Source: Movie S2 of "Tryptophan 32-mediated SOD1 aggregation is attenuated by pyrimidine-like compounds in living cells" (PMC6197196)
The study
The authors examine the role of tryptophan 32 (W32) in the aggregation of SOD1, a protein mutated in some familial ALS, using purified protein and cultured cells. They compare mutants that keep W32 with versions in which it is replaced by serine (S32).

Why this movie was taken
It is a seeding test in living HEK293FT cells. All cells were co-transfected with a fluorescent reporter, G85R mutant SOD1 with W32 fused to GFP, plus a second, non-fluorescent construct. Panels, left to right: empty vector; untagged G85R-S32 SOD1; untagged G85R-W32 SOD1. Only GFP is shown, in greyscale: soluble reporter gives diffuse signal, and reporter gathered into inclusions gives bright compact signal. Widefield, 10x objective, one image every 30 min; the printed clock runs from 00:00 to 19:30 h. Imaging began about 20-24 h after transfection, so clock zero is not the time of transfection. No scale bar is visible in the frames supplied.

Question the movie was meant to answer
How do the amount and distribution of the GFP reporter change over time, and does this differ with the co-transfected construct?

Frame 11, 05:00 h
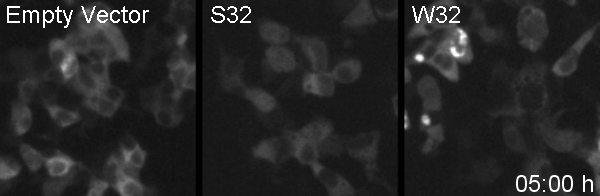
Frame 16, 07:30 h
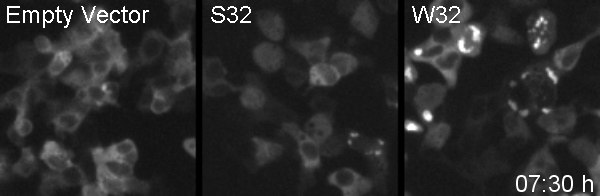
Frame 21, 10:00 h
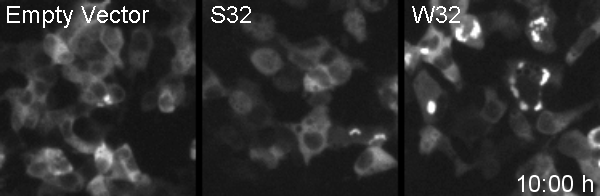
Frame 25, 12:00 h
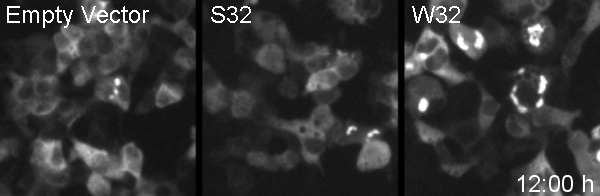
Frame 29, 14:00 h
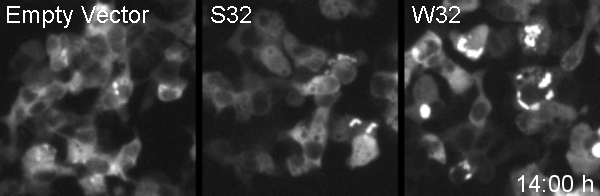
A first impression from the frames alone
Assembly starts mainly in dim cells, while many much brighter cells stay diffuse. Seen in frames: several converting cells are among the faintest before onset. Examples are the flat W32 cell at 05:00, the late-onset W32 cell at 12:30 and the dim cell beside the dense inclusion. The enlarged cell's brighter lower neighbour, the bright rounded S32 cell and most bright empty-vector cells stay largely diffuse for hours. The enlarged W32 cell is an exception, being both bright and inclusion-bearing. Established knowledge: simple concentration-driven nucleation should favour cells with the most protein. Inference: the ratio of untagged partner to reporter, local chaperone or degradation capacity, or an inhibitory effect of the GFP tag may set onset more than reporter level does. Early hidden depletion of the soluble pool, or spread thin cells looking dim in widefield, could also explain it.

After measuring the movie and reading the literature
Clumps start in dim and bright cells alike
A few strikingly dim cells do form SOD1 clumps, but only 9 of 34 clump onsets in three movies were in the dimmer half of their field, so there is no sign that clumping starts mainly in dim cells.

The claim needs converting cells to be dimmer than their neighbours. They are not: only 9 of 34 onsets fell in the dimmer half of their field, 3 of 8 in this movie, 2 of 13 in Movie S1 and 4 of 13 in the Movie S3 vehicle panel. The better test, a tracked onset rate against volume-corrected GFP, cannot be run here, because the movies are single-plane widefield.

The individual sightings are partly right. The flat W32 cell is faint before its foci appear, at 10 grey levels above background, rank 0.10 one frame before onset. The dim ring cell beside the dense inclusion already has its focus in frame 1, so its earlier state is unseen. The late W32 cell is mid-range. The S32 event is one mid-range and one dim cluster. Two late S32 cells, at ranks 0.84 and 0.86, and an empty-vector cell at 0.70 are brighter converters that the list omits.

One check cut partly against me. When brightness was read further before onset, median ranks fell: to 0.47 at three frames in this movie, with 4 of 8 below the middle, and to 0.55 at six frames in S1, with 6 of 13. Cells were not tracked, so movement pulls ranks to chance; pre-onset brightening is also possible. No lag gave a clear dim majority. The positive lean in S1 is not significant either.

The flat cell is dim per pixel partly because it is spread: 2,343 pixels against 280-1,070 for neighbours. Its summed GFP ranks third of ten drawn regions. Summed signal is not concentration, so it may still be dilute. Its soluble signal rises before onset, which speaks against depletion; the late cell's median dips from 27 to 22, while its area and total rise.

Cause is untested. The partner is not fluorescent, so its ratio to reporter cannot be measured, but it is not required for dim conversion: Movie S1 has no untagged partner and still has 2 of 13 very dim converters.

Figs 3-5, and the text and supplement passages I read, count inclusions but do not relate onset to prior expression. Overlapping authors earlier stated that the highest SOD1-EGFP expressers are most likely to form inclusions. In yeast, 82% but not all cells above a huntingtin threshold form them, so bright diffuse cells are ordinary.

Conclusion: a selection impression. Modest dependence either way remains possible.

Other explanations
1. True preference for dim cells: about 0.04. For: the flat cell and 2 of 13 S1 events are very dim; main movie is 4 of 8 below median at lag 3. Against: 9 of 34 overall.
2. Positive concentration dependence, blurred by thickness and noise: about 0.5, compatible with the best explanation. For: S1 median 0.75-0.79; prior statement by overlapping authors. Against: not significant (p=0.08 and 0.15) and weaker at longer lags. 
3. Partner-to-reporter ratio contributes: about 0.3. For: W32 partner gives far more inclusions than empty vector (Fig. 4B). Against it being required: S1 has no untagged partner yet has dim converters. Untestable per cell, as partner is not fluorescent.
4. Early depletion: about 0.1. Against: flat-cell soluble median rises 8 to 11 before onset and is 11-17 after. For: the late W32 cell falls from 27 to 22 between frames 25 and 26, though its area (350 to 549 px) and summed signal (9,300 to 13,900) rise, which fits spreading. The ring cell cannot be tested.
5. GFP tag blocks assembly at high reporter level: about 0.05. Against: brighter cells convert in S32, EV and S1. No direct test possible.
6. Detection bias, foci being easier to see on dim cytoplasm: about 0.5 as contributor. Not tested directly; it should inflate dim events, yet none are in excess.

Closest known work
Nearest: PMC5095133 (opened by keyword), overlapping authors, SOD1-EGFP in NSC-34 cells: the highest expressing cells are the ones most likely to develop inclusions. Same question, opposite to the reader's claim; different cell line, no untagged partner. Nothing firm is left as new. 
PMC8368079 (opened by keyword): huntingtin in yeast; inclusions never form below a threshold, and 82% but not all cells above it form them. Bright diffuse cells are the same pattern; protein and organism differ. 
PMC6484782 (opened by keyword): alpha-synuclein inclusions in yeast are strictly concentration dependent in single cells. 
PMC2833207 (opened by keyword): a GFP tag alters SOD1 properties; background to the tag rival. 
PMC6991973 and PMC5587256 (opened by keyword): W32 and G85R reporter aggregation; no single-cell onset against expression in the passages returned. 
PMC9342958 (not opened; abstract): nucleation barrier gives switch-like assembly of another protein.

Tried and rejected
A check: first automatic detector gave many cell-edge events; area ranks 0.55-0.93 but per-cell ranks 0.00-0.46, the latter apparently favouring dim cells. Rejected because off-peak event positions were compared with cell peaks. A check: biased high, because the null included cell edges (S1 p=0.001, 0.017, 0.787 at lags 1, 2, 4). A check uses the same local maximum for events and null; it used lag 1 for the flat cell and lag 2 for the rest, and a check repeats all at common lags. A check: S3 is palette-dithered, needed smoothing; the curation to 13 in a check was by eye. The S1 S32 panel gave 10 mostly non-focal detections, so it could not be used.

